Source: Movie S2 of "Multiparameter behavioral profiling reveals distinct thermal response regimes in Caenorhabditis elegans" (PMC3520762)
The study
The authors use an infrared laser to warm single freely crawling worms by set amounts, film them, and measure several aspects of behaviour in the laboratory strain N2 and in 47 strains with nervous system defects.

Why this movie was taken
It shows one animal of the reference strain N2 given the strongest pulse used, 9.1 °C above a baseline of about 20 °C; a companion movie shows the weakest, 0.4 °C. The worm, an adult hermaphrodite, is alone on an agar plate spread with E. coli. The pulse lasts 0.5 s, and the beam (about 1.5 mm across) heats the whole body. Pulses are applied to forward-moving worms; the moment of the pulse is not stated for this movie. Single greyscale stereomicroscope view, no fluorescent marker. Recordings last 15 s at 14 or 28 frames per second; 210 frames fits 14 per second. No scale bar or printed clock.

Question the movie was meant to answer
How do the worm's movement, speed and body posture change, if at all, after a strong heat pulse?

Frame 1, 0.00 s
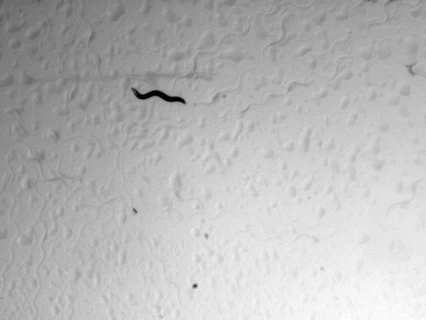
The animal is an adult C. elegans, a roughly millimetre-long worm that crawls on its side by sending dorsal-ventral bends along its body. Known circuitry gives the framework: B-type motor neurons, promoted by AVB and PVC interneurons, drive forward crawling, A-type motor neurons, promoted by AVA, AVD and AVE, drive reversal, and D-type neurons relax the muscle opposite each contraction. Heat is sensed by neurons including AFD and FLP in the head and PHC in the tail, partly through cGMP-gated channels in AFD and TRPV channels in FLP and PHC (PMC3308950). Because the beam warms the whole body, head and tail sensors are excited together, so the pulse tests which escape programme wins, and how speed and posture follow.

Here the worm holds a shallow, regular wave of nearly two wavelengths, four alternating bends that get weaker toward the tail, a typical crawling posture with no deep bend or coil. The paler end, farther from the fresh-looking groove, is probably the head, where the translucent pharynx lacks the dark gut contents; the tapered opposite end points back toward that groove, as expected if the worm has been crawling forward. A single frame cannot show direction or speed, but nothing in the posture suggests that a heat response has begun.

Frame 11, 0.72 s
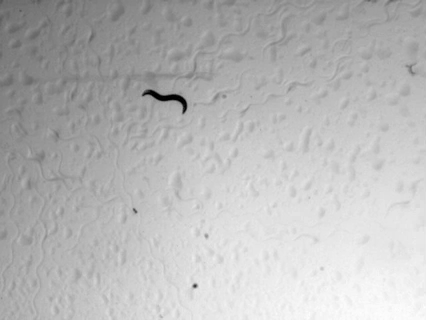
The worm has switched from forward crawling to a fast reversal, probably its first response to the heat. It creeps slightly headward for about 0.2 s, stalls, then from about 0.3 s slides backward. The paler end, very likely the head, is drawn in toward the trunk while the tail leads into a new, deeper bend. Bends now travel tail to head: the bend behind the head runs off the tip, flipping the head to the opposite side, and the next one moves up behind it. That wave direction marks active backward crawling rather than passive recoil.

Underneath, AVA, AVD and AVE have probably been recruited and now drive A-type motor neurons, while AVB and B-type drive falls away. If the pulse warmed head and tail together, head input such as FLP and AFD is so far outweighing PHC-driven forward escape. The pulse itself is not visible, so this movie alone cannot time it. A thermal trigger is likely, however, because the N2 worm in the companion weak-pulse movie also stops crawling forward and reverses 0.3 to 0.4 s into its recording.

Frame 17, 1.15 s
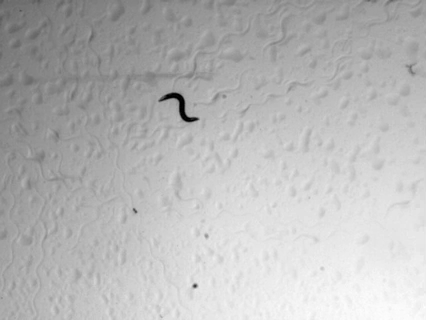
The worm sustains the reversal at speed, which makes a brief flinch unlikely. The body travels backward by roughly a third to two-fifths of its length in 0.43 s, without an obvious pause. The deep bend that was near the tail stays almost fixed on the agar while the trunk slides back through it, so it now lies in the front half of the body. The tail meanwhile curls the opposite way from about 0.93 s and starts the next bend. The previous bend runs off the head, tipping the nose one way and then the other. The bends grip the agar with little slip, so muscle work becomes backward thrust.

Fewer, deeper bends now span the body, about one wavelength, a posture change consistent with strong A-type drive. In other work, A-type motor neurons generate rhythm themselves and AVA sets their output; probably the tail units lead here, with D-type neurons relaxing the opposite muscle. No omega turn has begun.

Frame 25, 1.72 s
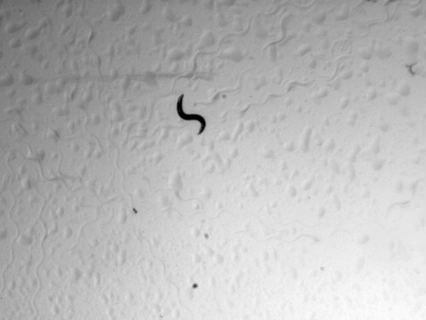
The worm keeps reversing, adding another half-cycle of backward crawling, but it has already begun to slow. The trunk slides roughly a third of a body length through a bend that stays almost fixed on the agar, at about 0.55 body length per second against about 0.76 in the last interval. The tail curls to the opposite side from about 1.2–1.36 s, roughly 0.4 s after its previous curl began. The front bend runs off the head by 1.65 s, and the nose then tips the other way as the next bend arrives.

The reversal has now lasted about 1.4 s. If the 0.5 s pulse triggered it, it has outlasted the stimulus, probably through persistent AVA and A-type activity, residual warmth, or both. The nose follows arriving bends without obvious extra sweeps. In other work, tyramine from RIM suppresses head movements during reversals through the LGC-55 channel (PMC3614513), which could contribute here. No head-to-tail fold marks an omega turn yet.

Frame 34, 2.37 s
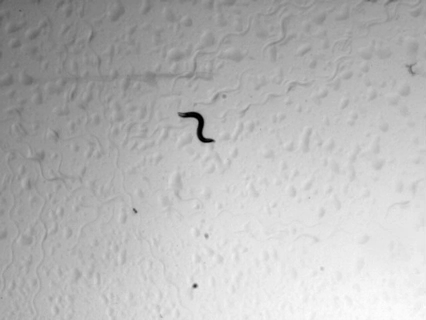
The worm is still reversing, now about 2 s in, but the rhythm is slowing. The trunk slides back through a nearly stationary bend by about a third of a body length, similar to the last half-cycle but taking 0.65 s instead of 0.57 s. The tail begins curling to the opposite side only around 2.0 s, about 0.6 s after its previous curl, against roughly 0.4 s before. The front bend tightens into a hook at the head by 2.0 s, then runs off the nose, leaving the head almost straight.

Bends remain deep, so the backward programme is losing pace before it loses amplitude. Probably AVA drive onto the A-type motor neurons is declining as the body cools or sensory neurons adapt, though one longer half-cycle could be ordinary variation. The head hook looks passive, the departing bend rather than the start of an omega turn, because the tail keeps leading and the hook opens again.

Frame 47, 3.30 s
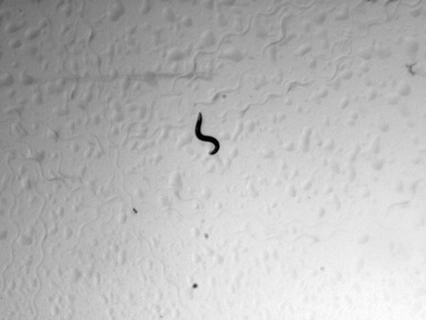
The worm keeps reversing, now for about 3 s, but the backward programme is clearly running down. The body slides back about a third of its length, as in the last half-cycle, but takes 0.93 s instead of 0.65 s, so its speed has fallen to less than half that of the early reversal. The tail starts its next curl around 2.5–2.66 s, about 0.65 s after the previous one; the curl is deepest near 3.15 s and is still held at the end. This second slow half-cycle makes ordinary variation a weaker explanation.

Bend depth holds, so the A-type motor neurons still drive strong contractions while the wave travels more slowly, probably because AVA drive is fading. Muscle fatigue or direct effects of heat and cooling could also contribute. The front bend shrinks to a hook at the head, then the nose swings out nearly straight between 3.01 and 3.16 s. The body slips slightly farther back afterward, so this is still reversal; neither an omega turn nor forward crawling has begun.

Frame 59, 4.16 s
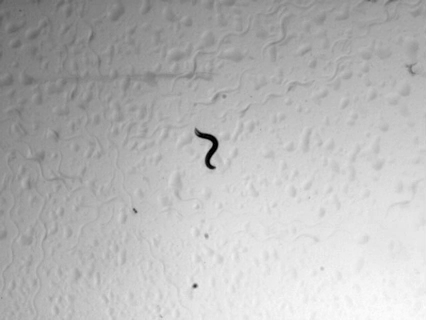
The worm is still reversing, about 3.9 s after it began, and the backward programme completes another half-cycle instead of stopping. The trunk slides back by a little under a third of its length in 0.86 s, through a bend that stays nearly fixed on the agar. That is the pace of the last interval, about a third of a body length per second, and it is even throughout, so the loss of speed has paused.

The tail unwinds its lingering curl by about 3.6 s, straightens, then clearly curls the opposite way from about 3.9 s. The curl it leaves lasted about 1.1 s, against about 0.7 s for the one before, so tail bends start less often but remain deep. Probably A-type units on opposite sides of the tail still alternate under weaker AVA drive.

The front bend shrinks to a hook, then runs off the nose, which flips across by 4.16 s. This is passive wave exit, not an omega turn. In other work, long reversals often end in omega turns (PMC3614513), but none has started here.

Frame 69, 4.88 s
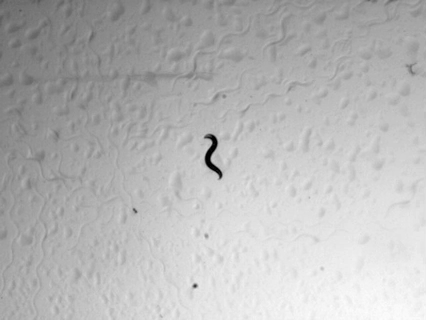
The worm is still reversing, about 4.6 s after it began. Backward travel is slower again: the body slips back by about a fifth of its length in 0.72 s, roughly a sixth slower than the last interval, and the tail leads throughout.

The tail straightens by about 4.4 s and its tip begins bending the opposite way around 4.6 s, about 1.0 s after the body behind it last switched sides. That is close to the previous half-cycle of about 1.1 s and longer than the last bend to this same side, about 0.7 s. The tail oscillator is therefore still slowing. Probably AVA holds the A-type motor neurons active at a lower level.

The S-shape behind the front bend looks somewhat more open at mid-body, but bending over the whole body is as strong as before, so this is wave phase rather than lost bend depth. The front bend stays nearly fixed on the agar and becomes a hook as the head is drawn into it. That is passive wave exit again; the head has not begun an omega turn.

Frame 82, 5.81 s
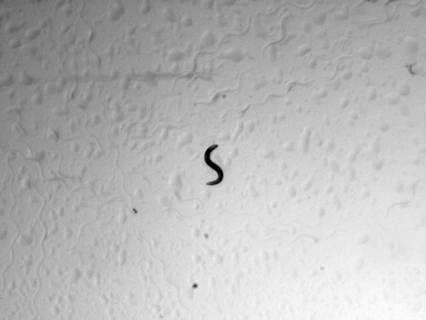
The worm is still reversing, about 5.5 s after it began, at a slow but sustained pace. It slips back by roughly a quarter of its length in 0.93 s, the last interval's speed, while the middle bend stays almost fixed on the agar.

The tail curl that began around 4.6 s is deepest near 5.6 s and is only starting to open at the end, with no opposite curl 1.2 s after it began. It has already outlasted every earlier half-cycle, including the last one to the same side, about 1.1 s. Slow alternation with strong bends suggests that AVA still holds the A-type motor neurons active, but that the tail units take longer to switch sides; muscle fatigue or lingering heat effects could also contribute.

The front bend runs off the nose by about 5.3–5.6 s, leaving the head nearly straight, then the head is drawn into the next bend and curves the other way. The tail still leads, so neither an omega turn nor forward crawling has begun.

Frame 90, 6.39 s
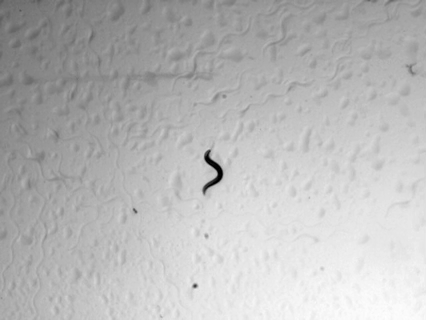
The worm is still reversing, about 6 s after it began, and the tail has finally switched sides. The tail swings out of its prolonged curl and is straighter by about 6.0–6.1 s, and its tip is bending the opposite way by about 6.3 s. The curl lasted roughly 1.5 s, the longest half-cycle so far. The delay therefore reflects slow alternation, not failure of the backward rhythm. Probably AVA still supports the A-type motor neurons, but at a level that lets the tail units switch only slowly; muscle fatigue remains possible.

The body slides back by about a seventh of its length in 0.58 s, close to the last interval's pace, while the mid-body bend grips the agar almost without slip. The front bend shrinks to a small hook as the head is drawn backward through it. That is passive wave exit, so neither an omega turn nor forward crawling has begun.

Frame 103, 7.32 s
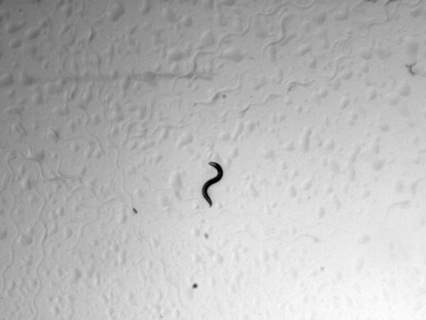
The worm is still reversing, about 7 s after it began, and its pace is unchanged. The body slips back by about a quarter of its length in 0.93 s, the same speed as in the last interval, while the mid-body bend stays nearly fixed on the agar and now lies just behind the head. The tail curl that began around 6.1–6.3 s deepens by about 6.7 s, then opens into a longer, smoother bend as the tail extends backward. At the end, the tail tip is nearly straight, with no clear opposite curl yet.

Steady backward motion with deep bends suggests that AVA and the A-type motor neurons are still active, holding a slow rhythm without failing contractions. Residual heat effects or muscle fatigue could contribute.

The small head hook opens and the nose flips across by about 6.9 s, then bends further as the head is drawn into the arriving bend. The tail still leads, so the head curve is not yet evidence of an omega turn.

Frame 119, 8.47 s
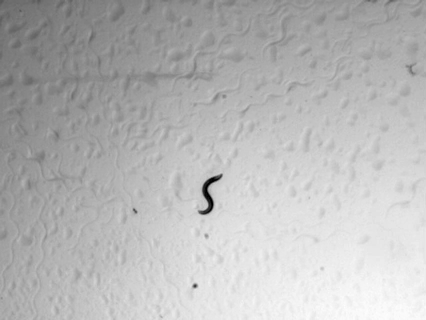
The worm is still reversing, about 8 s after it began, at a steady slow speed. The tail tip starts bending to the opposite side at about 7.3–7.6 s and curls clearly by 7.9 s, so the curl it leaves lasted roughly 1.3 s. That is shorter than the last half-cycle of about 1.5 s, but longer than the previous bend to the same side, about 1.0 s. The tail therefore lingers on one side longer than the other, while both sides go on slowing. The body slips back by about 0.3 of its length in 1.15 s, about the pace of the last interval and roughly a third of the early reversal speed.

Body speed has been on a slow plateau for about 4 s: probably AVA activity persists at a low level, and the A-type motor neurons still produce deep, alternating tail bends. Because this far outlasts a 0.5 s pulse, a sustained circuit state seems likely, though lingering effects of heat on nerve or muscle remain possible.

The front bend shrinks to a hook by 7.9 s and runs off the nose, leaving the head almost straight. No omega turn or forward crawling has begun.

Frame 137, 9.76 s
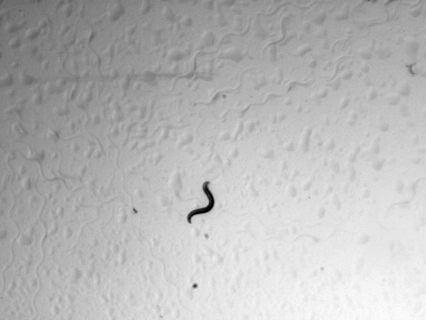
The worm keeps reversing, about 9.5 s after it began, and its tail switches sides once more. The tail curl straightens by about 8.9 s, its tip starts bending the opposite way around 9.1 s, and a clear curl has formed by the end. The curl it leaves lasted roughly 1.6 s, slightly longer than the last two (about 1.5 and 1.3 s).

The body slips back by about a quarter of its length in 1.29 s, slightly slower than before and less than a third of the early pace. Travel is nearly even across the interval, only a little slower once the new curl forms. The mid-body bend still grips the agar in place. The speed plateau is giving way to a slight further decline: AVA is probably still active, with A-type motor neurons alternating slowly.

The front bend shrinks to a small hook that has not yet fully run off the nose. This is still passive wave exit, with no omega turn or forward crawling.

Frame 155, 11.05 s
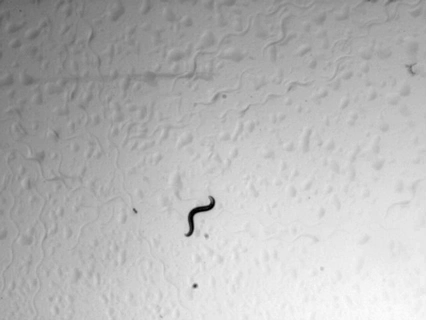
The worm is still reversing, about 10.7 s after it began, and its slow rhythm has become fairly regular. The tail uncurls by about 10.2–10.4 s, its tip starts bending the opposite way around 10.6–10.8 s, and a small hook has formed by the end. That is about 1.5–1.7 s after the previous switch, close to the last half-cycle, so the plateau continues.

The body slips back by a little over a quarter of its length in 1.29 s, somewhat faster during the first 0.4 s, while the mid-body bend stays fixed on the agar. Travel per half-cycle is still roughly a third of a body length, as early on, so the lost speed reflects slower cycling rather than slip or weaker bends. Probably low, persistent AVA activity keeps the A-type motor neurons alternating slowly; lingering heat effects on muscle remain possible.

The old head hook runs off the nose by about 10.0 s, and the head is drawn into the next bend. No omega turn or forward crawling has begun.

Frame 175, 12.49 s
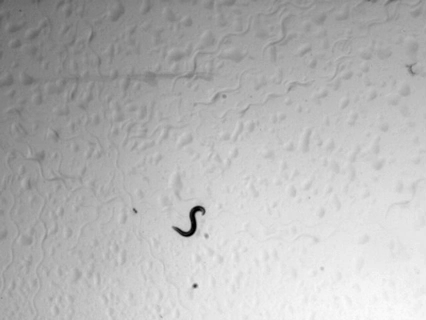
The worm's reversal is coming to an end, about 12.2 s after it began. The body slips back by about a quarter of its length in 1.44 s, but the pace falls within the interval, from about 0.23 to 0.1 body length per second, and is close to zero by the end. One slow tail bend fills the whole interval: the small tail hook deepens until about 11.8 s, then opens into a broad curve as the tail extends. The tip ends nearly straight with no clear opposite curl, so this half-cycle has already lasted close to 2 s, the longest so far. Probably AVA drive to the A-type motor neurons is running out, although muscle fatigue or lingering heat effects could slow the switching.

The old front bend runs off the nose by about 11.6 s, and the head then curls the other way into a hook. By 12.3–12.5 s this front bend turns the body through about 170°, sharper than any bend during the reversal, which stayed below about 160°. Because it deepens while the trunk is barely moving, it is no longer just passive wave exit; head and neck muscles are probably contracting actively, as at the start of a turn.

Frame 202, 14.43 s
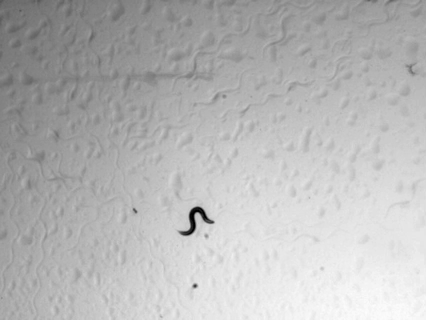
The worm ends its reversal with a deep bend of the front body and resumes forward crawling. Backward sliding has stopped by about 12.6 s, and the trunk then stays in place for about 0.8 s. During this pause the head hook loosens and tightens again, and the front bend deepens to about 200–220°, the sharpest posture of the movie. With the trunk still, this must be active bending of the head and neck. From about 13.4 s the head pushes out of the hook and the nose then bends the opposite way. The front bend stays nearly fixed on the agar as the body feeds through it, and the tail is pulled along. The head now leads, so this is active forward crawling, covering roughly a sixth of a body length by 14.43 s.

Probably AVA and A-type activity has fallen low enough for AVB and the B-type motor neurons to take over. The tail tip bends only weakly to the other side, near 13–13.5 s, so the last backward half-cycle was never completed. In other work, long reversals usually end in an omega turn, a deep ventral head bend in which the head slides along the body (PMC3614513). Here the head comes within about a seventh of a body length of the trunk without touching it, so this looks like an open, omega-like turn rather than a closed one. Which side is ventral cannot be seen.

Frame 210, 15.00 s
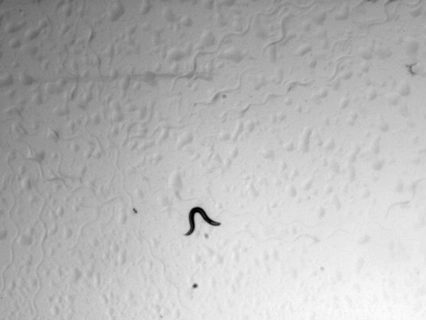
The worm continues forward crawling to the end of the recording, so the switch out of reversal was more than a brief pause. The head pushes ahead while the trunk feeds through a deep bend that stays fixed on the agar. The old tail bend shrinks to a small hook as the tail is pulled through it. Bends therefore pass toward the tail, as expected when AVB and B-type motor neurons have probably replaced AVA and A-type drive.

The body advances about a tenth of its length in 0.57 s, close to the late reversal pace and only about a quarter of the early reversal speed. The shallow bend at the head, opposite to the trunk bend, spreads back along the neck while the nose levels, which carries the worm away on its new heading.

Overall, the response is a fast reversal, then a long, slow one, then an open omega-like turn and modest forward crawling. The deep trunk bend remains, so posture has not recovered; residual heat effects, fatigue or a persistent circuit state could explain this.

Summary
C. elegans crawls by sending dorsal-ventral bends along its body. In known circuitry, AVB and B-type motor neurons favour forward crawling, while AVA and A-type motor neurons favour reversal. The worm begins in a shallow wave of nearly two wavelengths, creeps forward, stalls, and reverses from about 0.3 s. Its tail leads, and fewer, deeper bends, about one wavelength, grip the agar with little slip. Backward speed peaks near 0.8 body lengths per second, falls to about a third of that by 4.9 s, and then declines slowly. Tail bends slow with it, from about 0.4–0.6 s per side early on to about 1.6 s by 9–10 s. Bends stay deep. Sliding stops by about 12.6 s, after some 12 s of reversal. The front body then bends through about 200–220°, and from about 13.4 s the worm crawls slowly forward until 15.00 s. Probably heat input recruits AVA and A-type drive, which persists at a lower level before AVB regains control. Neural activity and temperature were not visible, and fatigue or lingering heat effects could contribute.

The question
The movie answers most of it. The worm changes from forward crawling to a fast reversal (0.3–0.72 s), keeps reversing while slowing severalfold (0.76 body lengths per second at 0.72–1.15 s, 0.27 at 4.88–5.81 s, 0.2 at 8.47–9.76 s), pauses in a sharp front bend (12.6–13.4 s), and resumes modest forward crawling (13.4–15.00 s). Bend amplitude roughly doubles from the shallow wave at 0.00 s and has not recovered at 15.00 s. The pulse is not visible and the forward baseline is brief. A thermal trigger is nevertheless likely, because the worms in two companion movies (N2 at 0.4 °C and the strain akIs11 at 9.1 °C) also change their movement 0.3–0.4 s into their recordings. With one animal here and no unheated control, this remains an inference. The N2 worm given 0.4 °C reversed at a steady 0.3 body lengths per second for about 5 s and then made a closed omega turn, so the strong-pulse reversal was faster at first and longer; one worm per dose cannot establish scaling.

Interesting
1. The worm slows mainly through slower bending: travel per half-cycle stays near a third of a body length, and bend depth and slip hardly change during the reversal. The rhythm and bend depth may be controlled separately. Sure of the pattern, unsure of the cause. Test: track curvature while imaging calcium in AVA, A-type neurons and muscle.

2. The backward path curves steadily, by roughly 80° between about 1 and 9 s, while tail half-cycles alternate long and short: about 0.4, 0.7, 1.0 and 1.3 s on one side, and 0.6, 1.1 and 1.5 s on the other. Dorsal and ventral drive may be unbalanced, steering the retreat. The curve and the alternation are clear; the link is speculative, since the lengthening rhythm may explain part of it. Test: score dorsal and ventral bends in many heated worms, then silence DA or VA neurons.

3. The worm leaves reversal through a sharp bend, its front end pointing almost opposite to its starting direction. The bend reaches about 200–220°, but the head never touches the trunk, so this looks like an open omega-like turn. The curved retreat supplies part of the reorientation. In other work, worms lacking the tyramine receptor SER-2 make such shallow omega bends (PMC3614513), so weak late tyramine signalling is one possible cause, a guess here. Test: measure exit angles and head-body contact across pulse strengths, and ablate turning neurons such as RIV or SMD.

